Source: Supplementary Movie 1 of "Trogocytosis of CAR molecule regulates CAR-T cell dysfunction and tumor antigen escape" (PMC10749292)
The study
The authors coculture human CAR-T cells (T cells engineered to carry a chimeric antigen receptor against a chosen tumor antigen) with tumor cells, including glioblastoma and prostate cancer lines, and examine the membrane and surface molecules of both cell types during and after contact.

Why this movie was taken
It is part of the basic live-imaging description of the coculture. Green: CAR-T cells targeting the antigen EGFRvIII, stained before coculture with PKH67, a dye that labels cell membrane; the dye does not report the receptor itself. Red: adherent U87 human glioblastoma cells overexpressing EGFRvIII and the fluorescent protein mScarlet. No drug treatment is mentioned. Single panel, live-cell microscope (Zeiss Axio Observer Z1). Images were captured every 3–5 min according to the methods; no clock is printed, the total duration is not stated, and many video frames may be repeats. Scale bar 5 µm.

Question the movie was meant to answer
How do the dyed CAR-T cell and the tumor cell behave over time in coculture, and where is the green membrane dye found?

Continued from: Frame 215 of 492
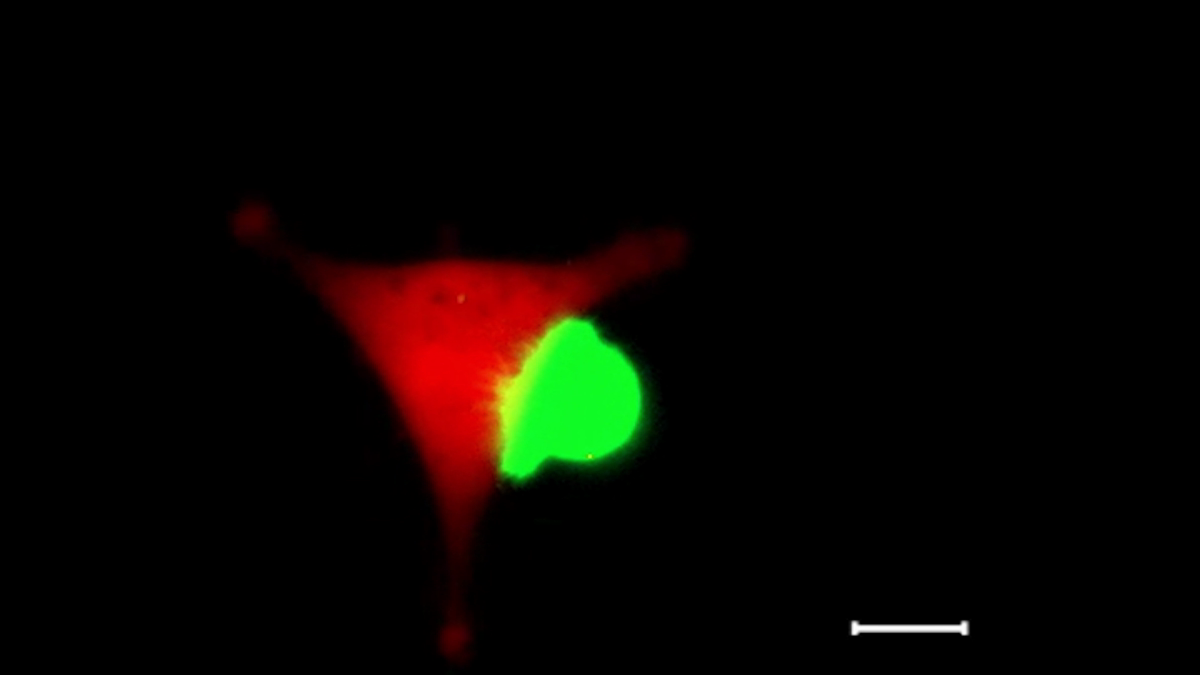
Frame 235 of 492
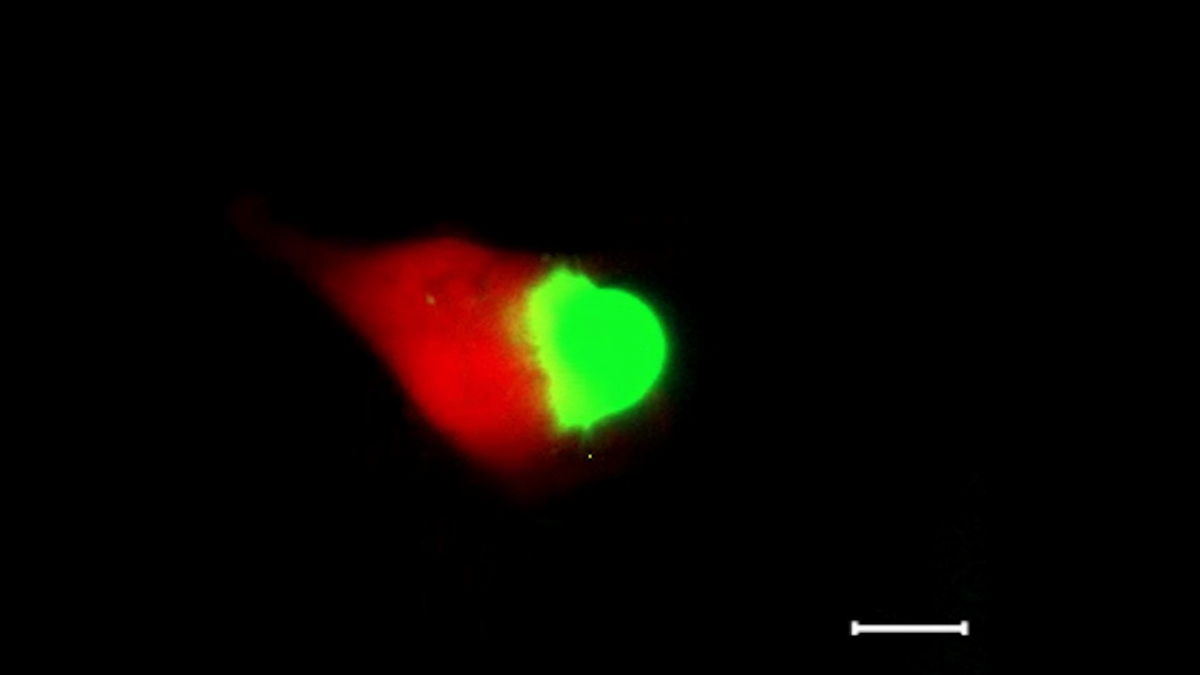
The tumor cell is losing two of its three main footholds and contracting into a more compact body. Its thinned processes first dimmed; in the next apparent acquisition step, the long process on the T cell's side of the body shortened by about 6 µm, and the arm beside the T cell disappeared as a distinct structure. Adhesion release under actomyosin tension would explain both. This could be stress from CAR-T attack or ordinary retraction; a faint lamella around the T cell's edge suggests some spreading persists, and mScarlet is retained without clear blebbing.

The CAR-T cell slides about 2–3 µm along the flank and rounds up, yet keeps a 7 µm contact. It swaps its filaments for a broad serrated skirt, as actin-driven spreading would produce.

The PKH67-positive dot persists, shifting about 1 µm and then nearly 2 µm, and ends about 3.5 µm from the T cell. This strengthens the transfer reading, although whether it is on or inside the tumor cell remains unresolved. Haze beside the skirt may be thin membrane or defocus.

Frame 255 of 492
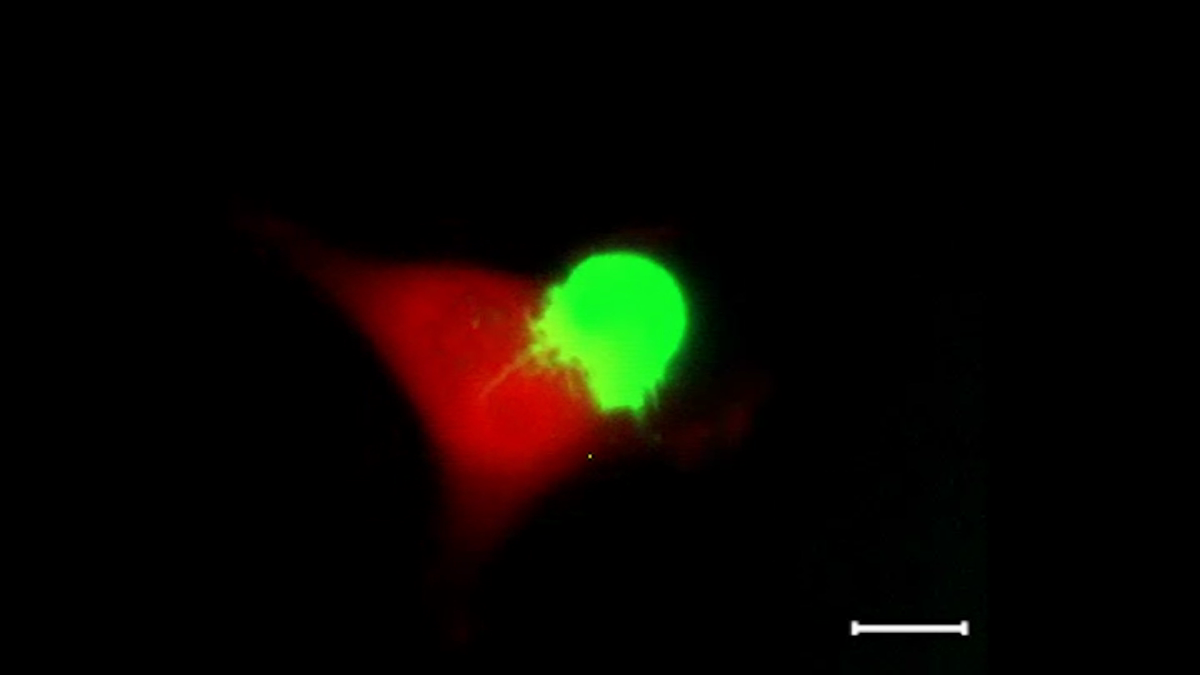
The tumor cell has re-spread while the contact continues, so its earlier contraction was reversible rather than the start of collapse. In what look like three acquisition steps, it grew a process of about 6 µm from the body's nearer end and spread a faint lamella past the T cell's outer side. New actin-driven protrusion and adhesion would explain this. mScarlet is retained, without blebbing.

The CAR-T cell rounds up and shifts 1–2 µm along the flank while its skirt divides into two feet. The upper foot bristles with filaments about 1 µm long; most then shorten, but one fine PKH67-labelled strand reaches about 3–4 µm over the tumor cell. It could be a filopodium, a retraction fibre or a membrane tether, and such strands offer a route for depositing membrane.

The PKH67-positive dot has moved about 2 µm toward the T cell and dimmed, perhaps through defocus or dye dispersal. Its independent motion fits cargo on or inside the tumor cell. A faint mottled PKH67 haze now lies over the tumor body within about 3 µm of the contact; thin T-cell membrane or transferred dye could both give it. A second faint fleck appears near the lower foot, but may be a fibre tip.

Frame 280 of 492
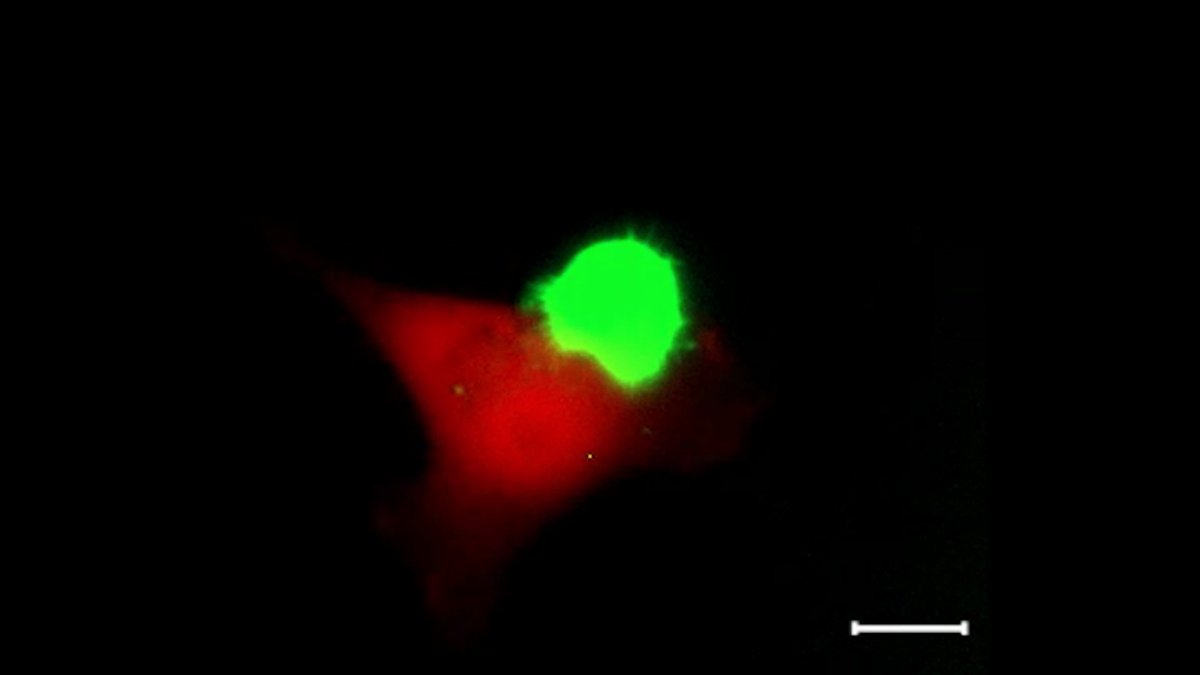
The CAR-T cell is pulling back its reach over the tumor cell, and a second possible PKH67 deposit is left behind. In what look like two acquisition steps, its bristled feet merged into a smooth tongue, which then shortened into a blunt, angular body still pressed to the flank. Actomyosin contraction would explain this. Spikes under 1 µm now ring its free side, probably microvilli, filopodia or retraction fibres, although a focus change could help reveal them.

The long strand faded, leaving a faint mottled haze beside the contact that could be deposited or thin attached membrane. The original PKH67-positive dot brightened, so its earlier dimming was more likely defocus than dispersal. It moved about 3 µm, farther than the tumor body's own shift of about 1 µm and not parallel to it, as intracellular transport or surface movement could produce. The faint fleck, nearly lost in between, now lies about 2 µm from the withdrawn foot, which favours a deposit over a fibre tip.

The U87 cell keeps its mScarlet and broadens its lamellae on both sides while its far process thins, so it still remodels rather than lyses.

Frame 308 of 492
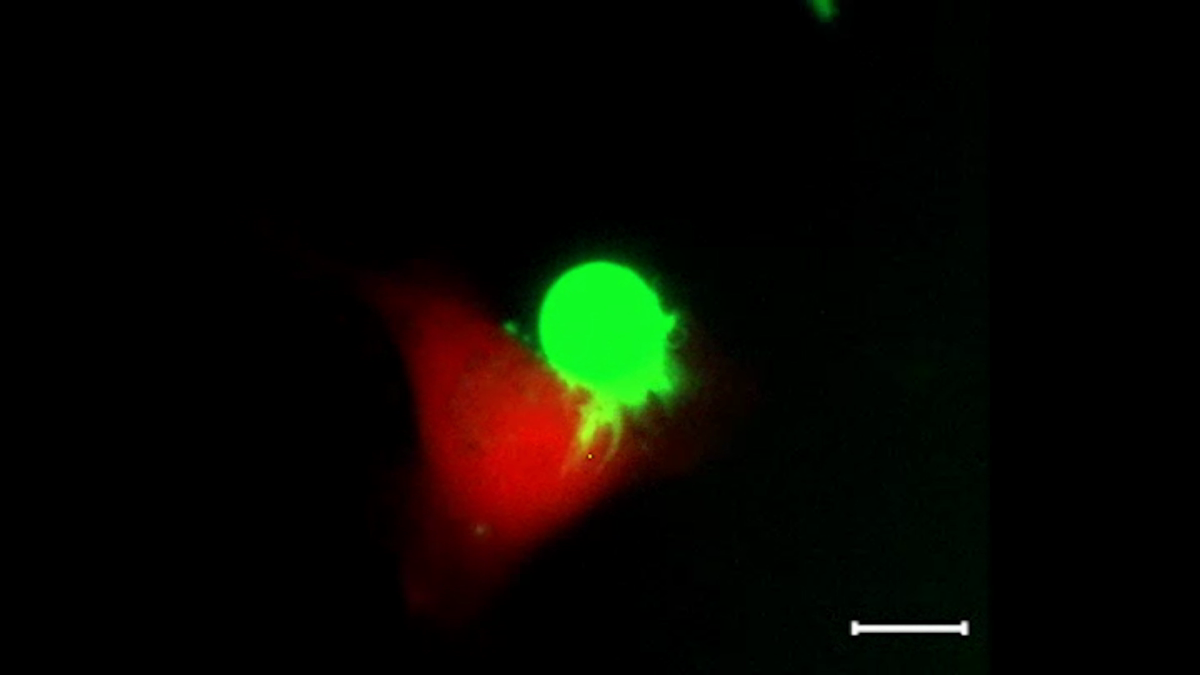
The CAR-T cell is rounding up while keeping hold of the tumor cell and rebuilding its filament fan, as PKH67 becomes clear across part of the tumor body. In what look like four apparent acquisition steps, it broadened into a sheet with an outward spur. It then drew in its body to a sphere about 5.5 µm across as the spur shrank and filaments grew from the contact edge. These now form curved strands reaching about 3.5 µm over the tumor cell. Cortical actomyosin tension would explain the rounding, and actin-driven filopodia the strands, although retraction fibres or pulled tethers are possible.

The mottled PKH67 haze has spread 3–4 µm into the tumor body and roughly doubled beside the contact. It is dim where mScarlet is brightest, probably the nucleus, so bleed-through explains it poorly. It is much weaker outside the tumor cell at equal distance, so glare explains only part of it. Dye in perinuclear membranes would fit, but out-of-focus T-cell membrane is not excluded.

Beads of PKH67-labelled membrane at the contact's other end became separate dots about 0.5–1.5 µm from the T cell, probably fragments left on the tumor margin unless thin tethers persist. The original dot jumped over 3 µm toward a tumor process, then slowed, as transport inside the tumor cell or movement on its surface could produce. The second fleck fades to the limit of detection.

The U87 cell thins its outer lamella and upper process but retains mScarlet, with no clear lysis. A separate PKH67-positive object at the field edge may be another T cell or debris.

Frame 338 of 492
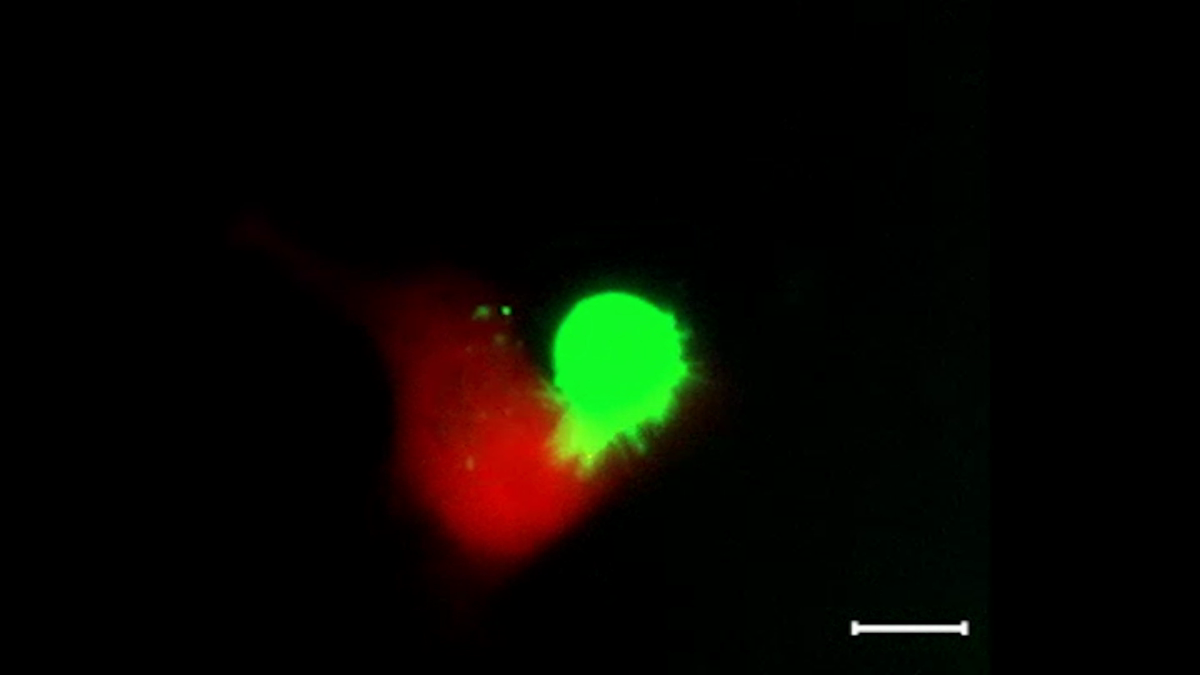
The CAR-T cell is withdrawing again, leaving PKH67-labelled fragments more clearly separated from it. In what look like three acquisition steps, its fan became a serrated skirt with one 3 µm filament; the filament vanished, and the skirt drew down to a blunt foot under a body still nearly 6 µm across. The cell slid roughly 1.5 µm along the flank and opened a gap at the contact's other end. There, the earlier dots became a cluster on the tumor shoulder, now about 2–3 µm from the T cell. This supports membrane transfer, probably by tearing or pinching of adherent fibres, though dye cannot distinguish surface debris from uptake.

The original dot moved inward by about 3 µm while the nearby tumor process retracted, fitting endosomal transport, retrograde surface flow or passive dragging. The mottled PKH67 haze over the tumor body persists after the fan is gone, though weaker in the last step, so thin fan membrane cannot be its whole source.

The U87 cell thickens at that end, yet extends a thin opposite process by about 4–5 µm in the last step: active remodelling, not visible lysis. The separate PKH67 object is only about 2 µm wide and drifted through, so it is more likely debris than another T cell.

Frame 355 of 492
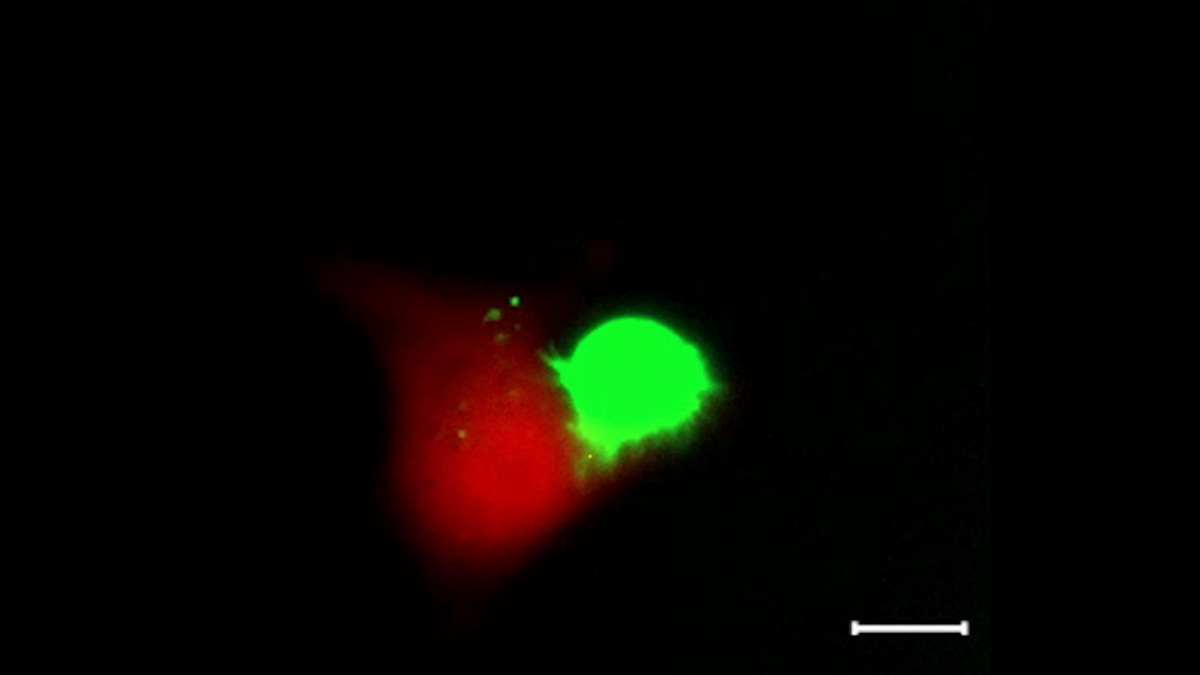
The CAR-T cell is shifting its grip again, and the PKH67-labelled fragments stay behind on the tumor cell. In what looks like a single acquisition step, it moved about 1.2 µm and flattened into a broader, tapered body. It also shortened its blunt foot and pushed a pointed foot with short filaments toward the tumor shoulder, partly bridging the gap that had opened. Local actin assembly at one end and contraction at the other would explain this.

Below the withdrawn foot, a faint PKH67 haze remains over the tumor margin, either membrane being left behind or a thin skirt still attached. The shoulder fragments move only about 0.5 µm and not in unison, while the T cell moves away, which argues against a shared rigid tether. The original dot moved roughly 1.4 µm; transport or surface flow remains possible.

The U87 cell retracts its long process by about 3–4 µm, so that extension was short-lived, while a dim mScarlet lamella spreads beyond the shoulder. It retains mScarlet without blebbing.

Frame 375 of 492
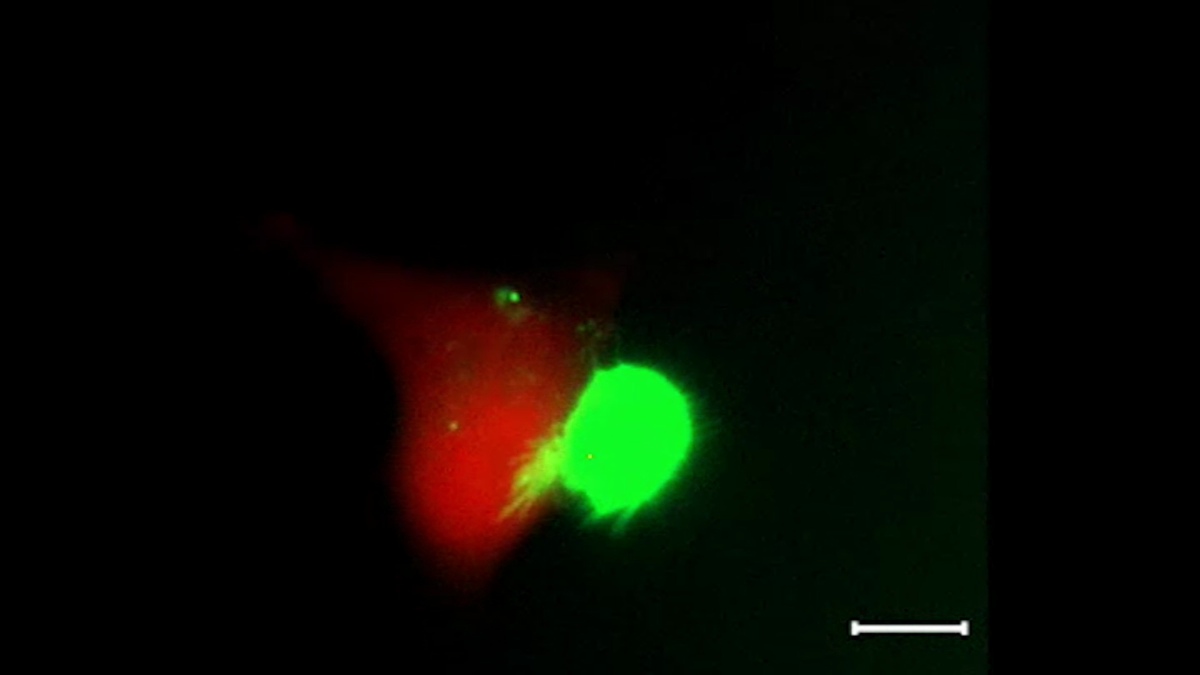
The CAR-T cell is moving its main foothold from the tumor shoulder to the thicker cell body, shedding more membrane as it goes. In what look like three acquisition steps, it first withdrew the pointed foot and raised spikes on its free side. It then tapered into a foot on the tumor body, and finally rounded up as that foot became a filament fan reaching 3–4 µm over the target. Its body slid about 2.5 µm along the flank. Actin-driven protrusion ahead and contraction behind would explain this repeated cycle of spreading and release.

Faint PKH67-positive dots mark where the pointed foot had been, about 2 µm from the T cell; a thin strand may still join some of them. The older shoulder fragments draw together but stay near the shoulder, as clustering on the surface or in endosomes could produce. The original dot moves about 1.4 µm and then mostly back, ending 0.5 µm from its start, as back-and-forth vesicle transport or passive dragging could do. The mottled PKH67 haze over the tumor body is clear again, though light in the medium has also risen.

The U87 cell re-extends its far process by roughly 2.5 µm, broadens its shoulder lamella and shortens its opposite tail. It retains mScarlet, with no visible lysis.

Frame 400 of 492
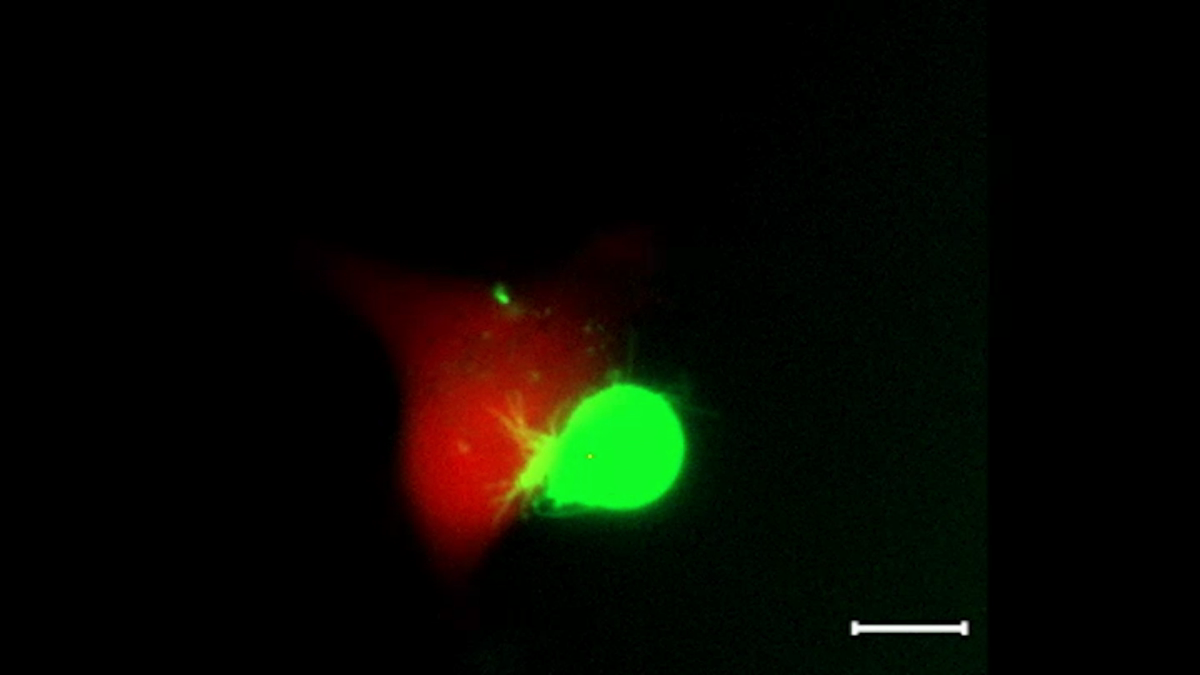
The CAR-T cell is concentrating its grip on a single foothold on the tumor body while its rear lets go of the shoulder. In what look like two acquisition steps, it became a smooth teardrop tapering into the contact, and its shoulder-side edge withdrew about 1 µm. Its filament fan, at first a one-way brush, split into two tufts that now splay in opposite directions, the newer one reaching 2–3 µm over the target. Actin-driven filopodia growing from a thickened foot, with actomyosin tension behind, would explain this. Fine strands trailing from the withdrawn side are probably retraction fibres.

The faint PKH67-positive dots near the shoulder stay nearly in place as the T cell withdraws, supporting shedding. The older shoulder fragments tighten into one elongated spot, as clustering would produce. The original dot shifts about 1 µm and blurs, probably through defocus, while several dim dots over the tumor body are clearer, possibly dispersed or internalised membrane.

The U87 cell shortens its far process, broadens its shoulder lamella and retains mScarlet without blebbing.

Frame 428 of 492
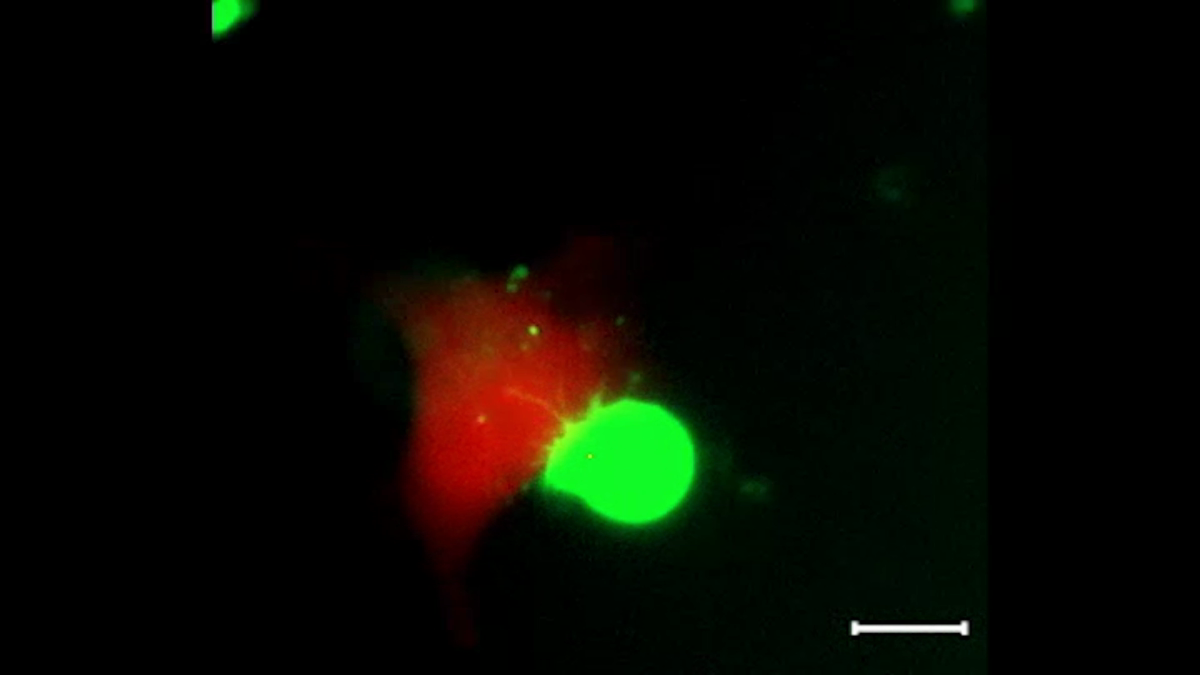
The CAR-T cell gives up its narrow foothold and rebuilds a broad contact on the tumor body. In what look like four acquisition steps, its fan first collapsed into a stubby foot and then a tapered tip. The contact re-widened with short spikes, and one PKH67-labelled filament now reaches about 3 µm over the target. Local actin regrowth would explain this; the contact is still not settled.

The elongated shoulder spot separates: its compact bright part appears to move inward, now about 2.5 µm from a dimmer cluster left at the margin. This fits endocytic uptake and inward transport, though retrograde surface flow remains possible. A beaded strand on the T cell's shoulder side leaves a nearly detached bead, suggesting continued shedding.

The U87 cell shortens its far process by about 2 µm while extending its opposite tail by nearly 3 µm, keeping its mScarlet without lysis. New PKH67 haze over the far process coincides with other PKH67-positive objects entering the field, one perhaps another T cell, so it is more likely out-of-focus material than transfer.

